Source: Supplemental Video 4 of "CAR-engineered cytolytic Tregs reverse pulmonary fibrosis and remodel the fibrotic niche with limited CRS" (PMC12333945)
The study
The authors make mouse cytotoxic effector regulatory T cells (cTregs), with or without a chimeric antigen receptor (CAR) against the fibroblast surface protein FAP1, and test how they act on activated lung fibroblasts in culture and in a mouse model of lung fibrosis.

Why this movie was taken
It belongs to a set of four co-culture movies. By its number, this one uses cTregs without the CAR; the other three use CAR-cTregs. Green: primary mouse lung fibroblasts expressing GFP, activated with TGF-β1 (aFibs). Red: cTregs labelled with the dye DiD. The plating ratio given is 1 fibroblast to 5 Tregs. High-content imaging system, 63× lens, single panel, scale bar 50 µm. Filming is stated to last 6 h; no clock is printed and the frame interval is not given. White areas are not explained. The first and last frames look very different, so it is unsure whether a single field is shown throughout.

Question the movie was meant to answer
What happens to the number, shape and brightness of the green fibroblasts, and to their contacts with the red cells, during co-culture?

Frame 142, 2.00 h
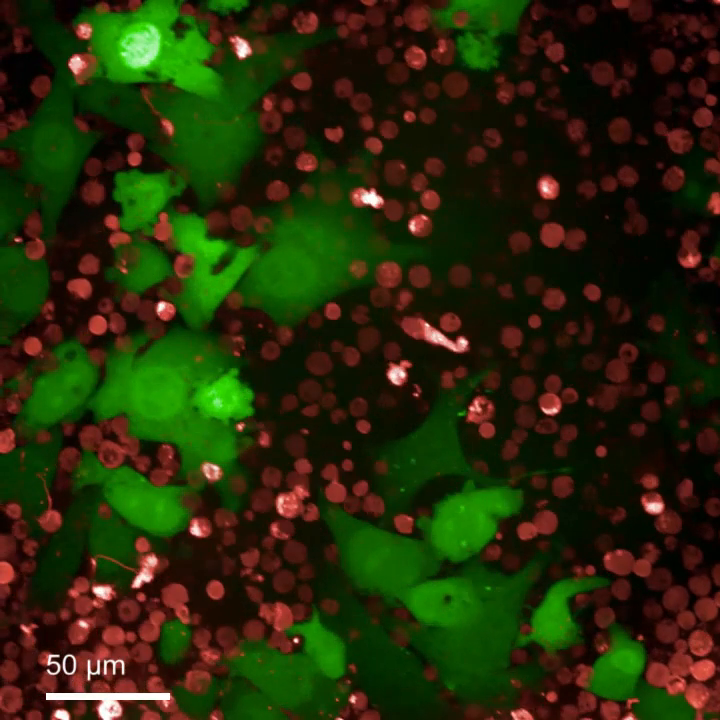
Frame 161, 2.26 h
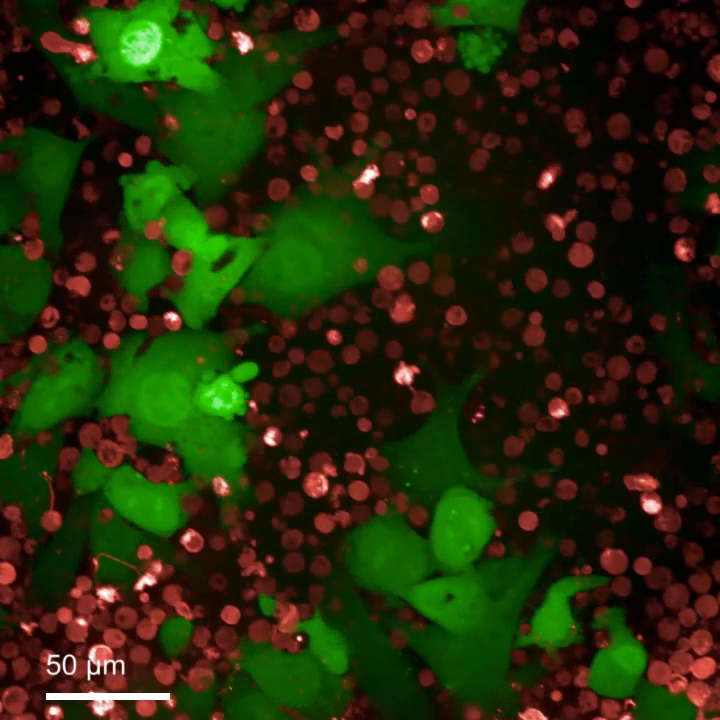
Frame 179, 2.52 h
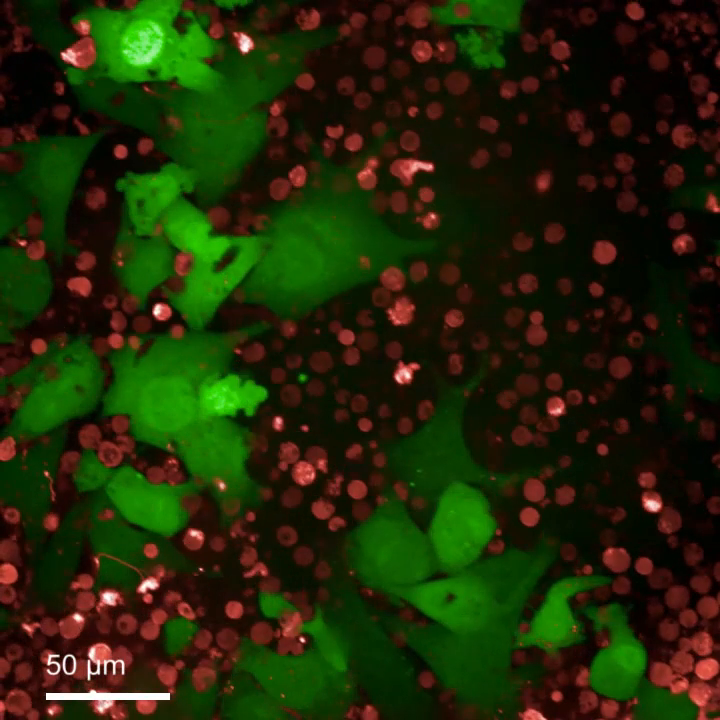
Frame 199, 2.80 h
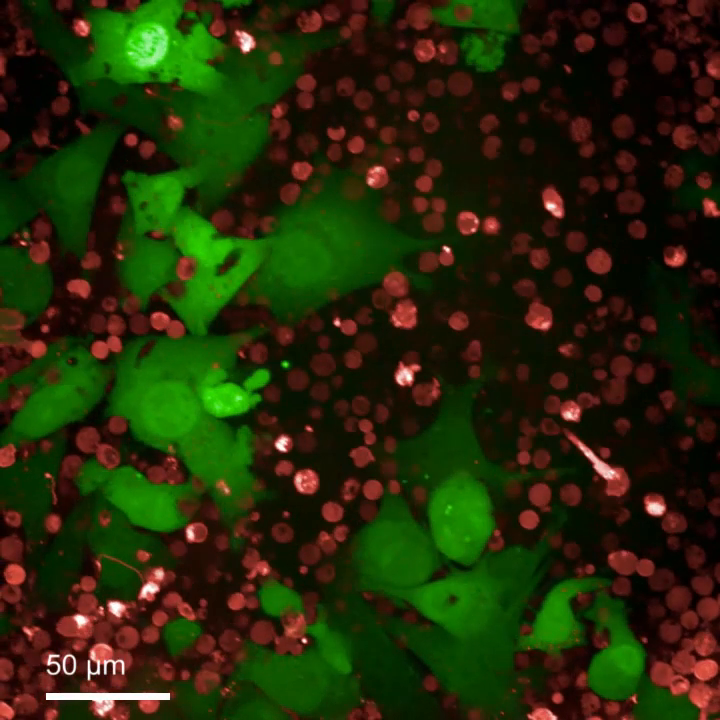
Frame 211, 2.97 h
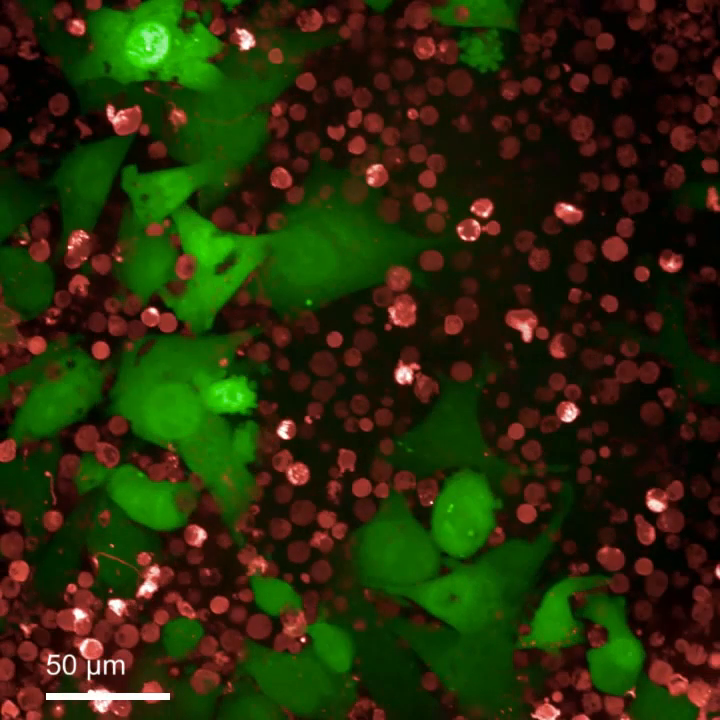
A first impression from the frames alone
A GFP-retaining fibroblast loses much of its spread area while cTreg-sized bodies occupy one end. Frames: this cell starts as a long spindle, becomes oval by about 1.9-2.0 h, and ends as a small four-sided body with roughly half its starting length by eye. From about 2.4 to 3.8 h a round, faintly DiD-positive body overlaps its right end. That end then looks notched, and a cTreg-sized body lies in or beside the notch near 5 h. GFP stays clearly visible. The notes do not follow this cell. Established: T cell contact can deliver sublethal injury, and contraction alone can also reduce spread area. Inference: this may be long contact with sublethal retraction, mechanical displacement, or shrinkage under crowding by the dim neighbours. Shortening had begun before the overlap became clear.

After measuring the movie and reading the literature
Fibroblast halves its area; no contact link shown
One green lung fibroblast really does lose about half its visible area while T cells sit at its end, but a nearby fibroblast with almost no T cells at its border loses as much, and the "long-lasting" T cell is in fact two different cells one after the other.

What would settle the cause is missing: no fibroblast-only well, z-stack or damage reporter. The claim kept is narrow. One fibroblast shrinks, and its contact with cTregs is not shown to be the reason.

The shrinkage is real. The lower-left spindle, 43-46 µm long for the first hour and a half, begins to shorten near 1.6-1.8 h and ends at 24 µm. Its in-plane area falls from 558 to 298 µm² and the trend holds at three thresholds. GFP is retained; a small step near 4 h is shared by the field. The movie has 42 distinct images.

The contact story needs correcting. A cTreg-sized body meets the right end at about 2 h and indents it at 2.5 h. GFP then closes around and through it while its red signal fades by about 4 h. The cTreg later in the notch is another cell.

Does contact explain the loss? The available counts say no, with limits. In this movie the one fully tracked low-contact fibroblast shrinks as much. Across four movies, 9 of 26 tracks lose over a fifth of their area: 5 of 7 low-contact and 4 of 19 higher-contact cells. Only six of the nine survive inspection by eye, the other three movies contain CAR cells, and no single movie gives a significant trend, so I do not claim that contact protects. In the study cell, border red does not predict the next loss. Bulk assays show few fibroblasts killed by CAR-less cTregs.

The likeliest account, 65%, is retraction or a smaller cross-section in one plane, with neighbours spreading around the cell. This is inference. Against a simple time trend, 17 of 26 cells did not shrink this much.

The most novel reading is that the fibroblast enclosed one cTreg. The fade is unusual: 0 of 61 other cTregs dimmed as far, although the follower under-counts fading, and another edge cTreg stayed bright. Slipping above or below the fibroblast would look the same. Fibroblast uptake of leukocytes and hepatocyte uptake of Tregs are in print, and the latter was CD4-selective, whereas these cTregs were sorted as CD8+. I give it 17%, for one event.

The paper reports neither event. Its text, Figs 2 and 3, Figs S4, S5 and S16 and the movie legends give killing, activation and bulk readouts. Overall: a real but ordinary shape change, wrongly tied to one long contact, and of low interest.

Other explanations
1) cTreg-caused sublethal injury or retraction: about 12%. For: close apposition and indentation at the shortened end. Against: onset before overlap, low-contact cell shrinks as much, contact not positively linked to loss in 26 tracks, near-background killing by CAR-less cTregs (Fig 3B,E; S16A). Untested: reporter, fibroblast-only well.
2) Focus change or covering by a neighbour as sole cause: about 15%. For: field-wide step at f286. Against: most loss is gradual and outside that step; 17 of 26 tracks do not lose 20%.
3) Other, including early death: about 8%. For: it is rounded down at the end. Against: GFP kept, no blebs or fragmentation in this cell.
Separate questions, not exclusive of the above: local shaping of the notch by bodies 1 and 2 about 60%, though one 7 µm body covers only about 40 of 260 µm² lost (inference); uptake of body 1 by the fibroblast about 17%. For uptake: closed GFP rim, void and red fading together, a fade not matched by 0 of 61 other cTregs. Against: no z-stack; local slipping above or below the fibroblast gives the same picture; GFP over the void is already half of core.

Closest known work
PMC8410835 (opened at passages), nearest for the reader's claim: sublethal, reversible CTL hits on target cells, shown with calcium and DNA-damage reporters. Same: non-lethal lymphocyte contact. Differs: antigen-specific CD8 cells and reporters; no contact link here.
PMC8325834 (opened at passages), nearest for the overlap: primary human skin fibroblasts take up leukocytes at 1.4%. Same: a fibroblast as possible host. Differs: heat-treated PBMC, counted cell-in-cell structures, no Tregs.
PMC7057271 (opened at passages): hepatocytes engulf live CD4 T cells, Tregs preferentially. Differs: host cell; and the source's cTregs are sorted as CD8+CD25+ with Foxp3 (Fig 2B), whereas that uptake was CD4-selective.
PMC12333945 (source, opened): same experiment, event not described. Left as new: nothing for the shrinkage; only an unproven single uptake event.

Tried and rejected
First segmentation clipped the cell, replaced by a check. First multi-cell run printed nothing, rerun; tracks marked F dropped, leaving 26. Three of nine automatic shrinkers rejected by eye. Rejected: one persistent cTreg in the notch. Rejected: stepwise link of contact and area loss. Rejected: general fading of cTregs or field dimming as the reason body 1 fades (0 of 61 below 0.3; another cTreg at a fibroblast edge stayed bright).

